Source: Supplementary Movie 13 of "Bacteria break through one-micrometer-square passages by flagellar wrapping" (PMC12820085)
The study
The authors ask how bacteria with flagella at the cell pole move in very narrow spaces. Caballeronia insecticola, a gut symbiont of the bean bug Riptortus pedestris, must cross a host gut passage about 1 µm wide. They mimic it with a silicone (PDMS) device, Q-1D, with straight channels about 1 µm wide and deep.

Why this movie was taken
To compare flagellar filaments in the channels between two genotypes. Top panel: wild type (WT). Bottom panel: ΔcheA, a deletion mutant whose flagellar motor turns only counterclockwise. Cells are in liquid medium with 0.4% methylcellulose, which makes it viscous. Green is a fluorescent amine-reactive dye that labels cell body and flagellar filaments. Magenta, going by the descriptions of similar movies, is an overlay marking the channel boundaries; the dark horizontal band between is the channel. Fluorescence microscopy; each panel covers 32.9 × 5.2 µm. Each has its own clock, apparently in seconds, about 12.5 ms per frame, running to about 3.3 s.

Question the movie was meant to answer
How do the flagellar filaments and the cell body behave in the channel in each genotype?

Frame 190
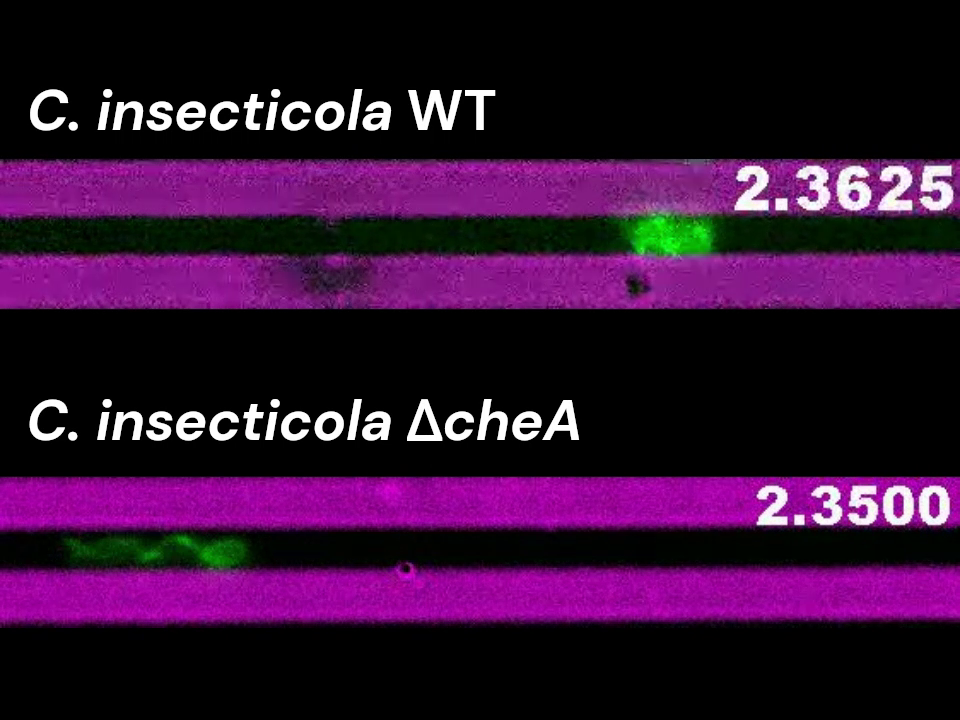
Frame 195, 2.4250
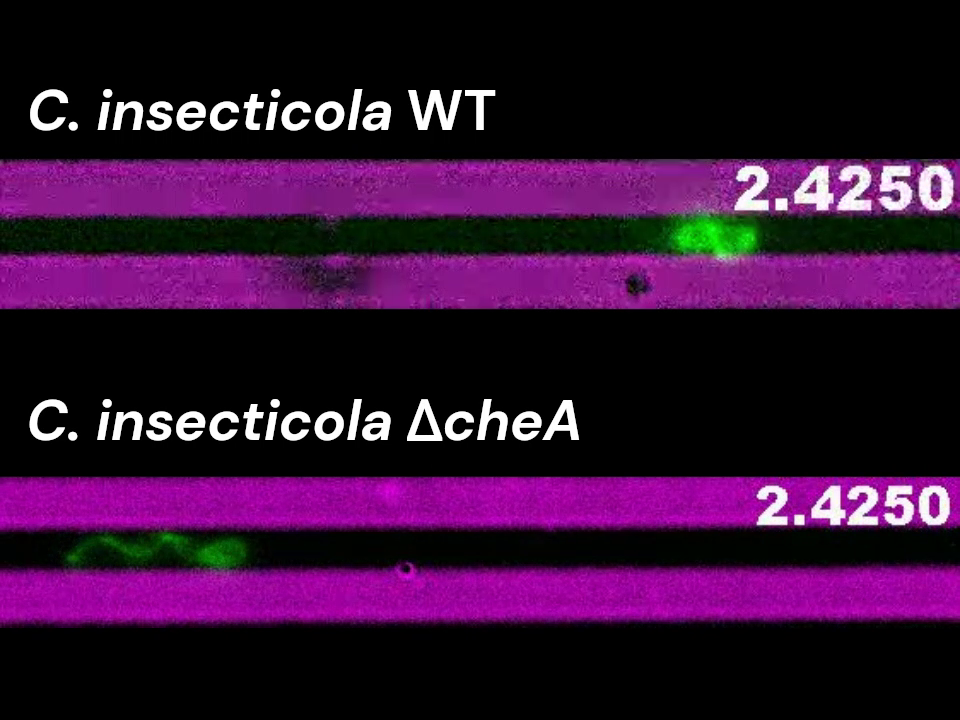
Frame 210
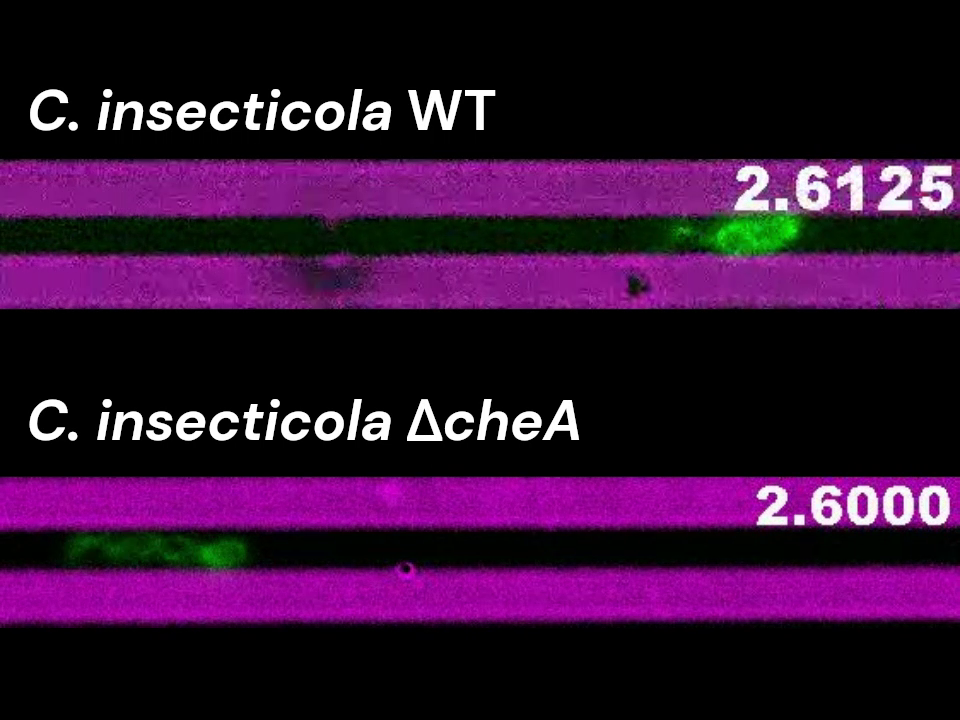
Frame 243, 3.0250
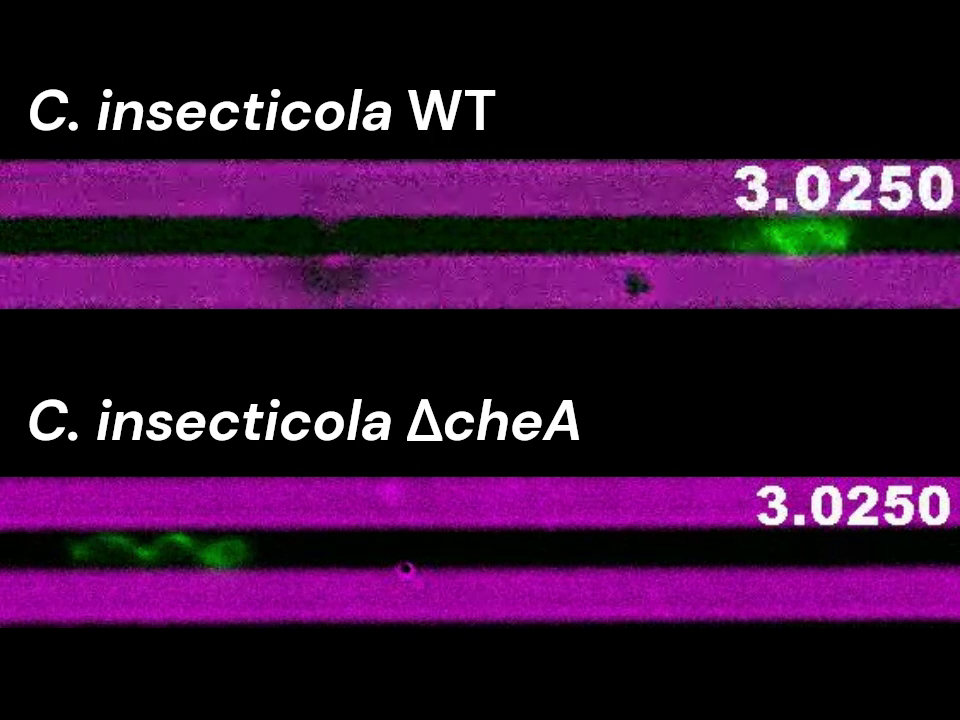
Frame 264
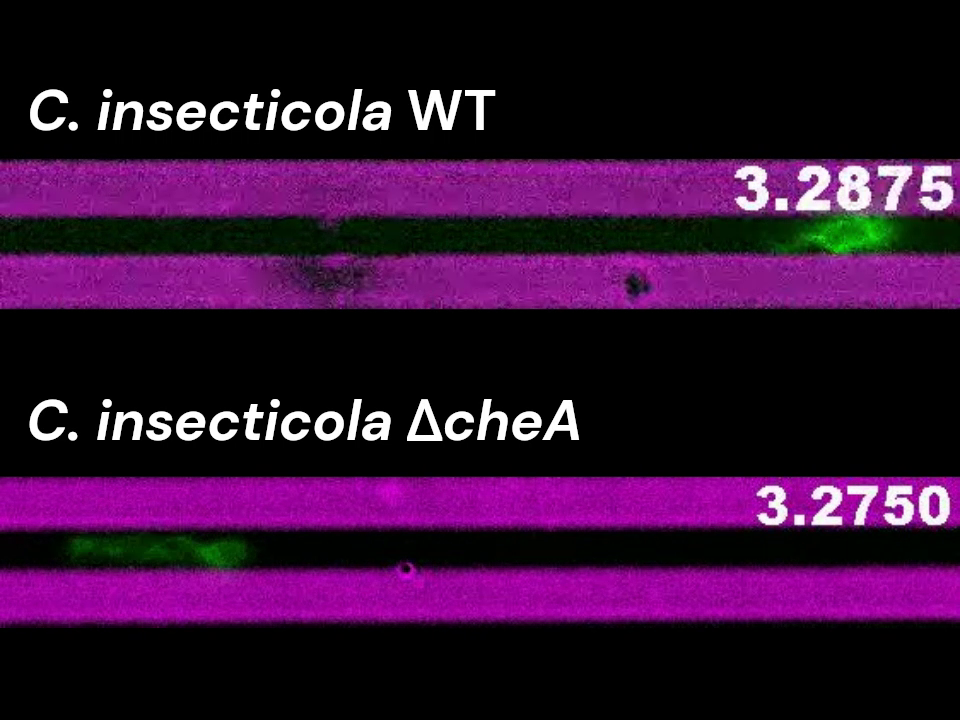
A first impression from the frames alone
Wild-type stop looks like an aborted unwrapping: filaments rearrange, then the cell restarts in the same direction. Seen: the front stays nearly in place around clock 2.6-2.8. A thin strand continuous with the body (2.6125, 2.6250) is drawn in, and the label becomes shorter and more compact (2.8125). My earlier frame-by-frame notes also record a short strand and gathered label at the leading pole, then a band running rearward as motion resumes. The cell neither swims backward nor fully unwraps. Inference: a brief motor reversal began to loosen the wrap and then reverted, or the channel prevented the wrap from opening. If so, confinement could convert a reversal into a pause, making travel in the gut passage more one-directional. A motor pause with elastic recoil, or wall snagging, would look similar.

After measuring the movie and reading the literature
Wrapped swimmer stalls, loosens, restarts in same direction
In one recording, a bacterium screwing itself through a one-micrometre channel with its tail filaments wrapped round its body stopped for about 0.15 seconds; the turning wrap slowed to almost nothing and slipped slightly the wrong way, and then the cell went on in its original direction.

First, what could not be tested: whether the motor reversed or only paused, and whether the channel matters. No motor readout, CW-locked mutant or width series exists in these files. The evidence is one stop in one cell, plus three interruptions in one other cell.

The wild-type cell swims with its flagellated pole in front and filaments wound round its body. Bright bands run from front to rear, the sign of a wrapped bundle screwing the cell forward; in 203 of 203 baseline intervals the wave was rearward (median -19 um/s).

The stop is real. The front halts for about 0.15 s (frames 210-221) and backs up by no more than 0.12 um. The wave slows smoothly, lingers near zero, and is weakly forward at about 2 um/s around frames 215-220. With the front fixed, the rear tip comes forward by 1.2 um; thin projections appear ahead of the leading pole, then a bright loop there, which is laid rearward as a new band before speed recovers. The first reader's description holds, and the wave-direction test that would refute it comes out as a loss and slight reversal, not as unchanged.

Several measurements weaken a true reversal: near-zero or slightly rearward wave speed for most of the stop, mixed sign in the rear half, and a front-pole label excess barely above the baseline maximum. A left-handed wrap turned CW, as reported in P. putida, should drive waves rearward, so CCW should drive them forward; but a pause with elastic recoil fits at least as well. Pauses in wrapped swimming are already published, and a model predicts that abrupt reversal can interrupt unwrapping.

In Movie S12 the bundle first unwraps completely and the rear edge backs up 1.6 um. In two later, closely spaced interruptions the filaments spread into rings at the front while the rear edge stays or creeps forward, then compact, and the cell goes on. Wave direction was not measured there. The full unwrapping shows that a channel does not always forbid it.

A caution: between frames 193 and 196 the cell jumps about 1.5 um while the clock runs normally, in S10 too. Frames are probably missing just before the stop, so displayed times cannot be trusted across that point.

In what I read, the paper describes reversals but not these incomplete events; Fig. 3i uses this cell only before the stop. I call it a new case of a known kind. That channels turn reversals into pauses remains a hypothesis.

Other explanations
1. Motor pause plus recoil, no reversal: about 50%, not excluded. Such pauses are reported in P. putida (PMC5711944).
2. Brief CCW reversal that reverted (the reader's first reading): about 35%. Forward wave is in the predicted direction but weak and 4-5 frames long. One of several filaments switching is included here and cannot be resolved.
3. Wall or debris snag loading the motor: about 10%. No obstacle visible, but the wall there is partly hidden by the clock and overlay.
4. Splice or encoding artefact: below 5% for the stop itself; a real jump exists at 193-196, but the stop is continuous and appears in the separate S10 encoding.
5. Strand rotating out of focus: may explain part of its shortening, but not the wave change and the polar loop together.
6. Channel prevents the wrap from opening (the reader's second reading): not tested by width. Against it as a rule: in S12, 1 of 3 interruptions unwraps fully inside a channel, though that channel may be looser.

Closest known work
Nearest, opened (passages): PMC5711944 (Hintsche 2017), P. putida. All three modes, wrapped included, are interrupted by stops in motor rotation, some very short, longer ones with halt of the body and gradual bundle disassembly. Same: a pause in wrapped swimming. Left as new: a frame-by-frame example inside a 1 um channel, in C. insecticola, with slight forward slip, a loop at the front pole and re-wrapping.
PMC9021275 (model; passages opened): pauses relax the filament; a sudden reversal without a pause interrupts unwrapping. Differs: no channel, no same-direction restart in the passages read.
PMC12820085 (source, opened): full wrap/unwrap reversals in the channel.
PMC6158295 (H. suis) and PMC7332011 (C. jejuni): abstract openings only. The earlier wrapping study of this symbiont (ref. 13) was not found in the search and was not read; it may already show this.

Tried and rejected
Speed burst at frames 193-196 as behaviour: rejected, it is one 1.1 um step plus one 0.44 um step with a normal clock. Whole-pixel wave speed gave zeros for most of the stop; repeated with subpixel fits in the S10 encoding, where the front-half split failed and was not rerun. Lag-4 correlation rejected for aliasing outside the stop. Rear strand as a sign specific to the stop: rejected, it is seen in moving frames. Front-pole label excess as strong evidence: downgraded, barely above the baseline maximum. Movie S3 for stop counts: at 0.2 s per frame it cannot resolve a 0.15 s stop. cheA panel as control: unusable, the cell hardly advances, is unwrapped, and nearly every second frame is a duplicate.

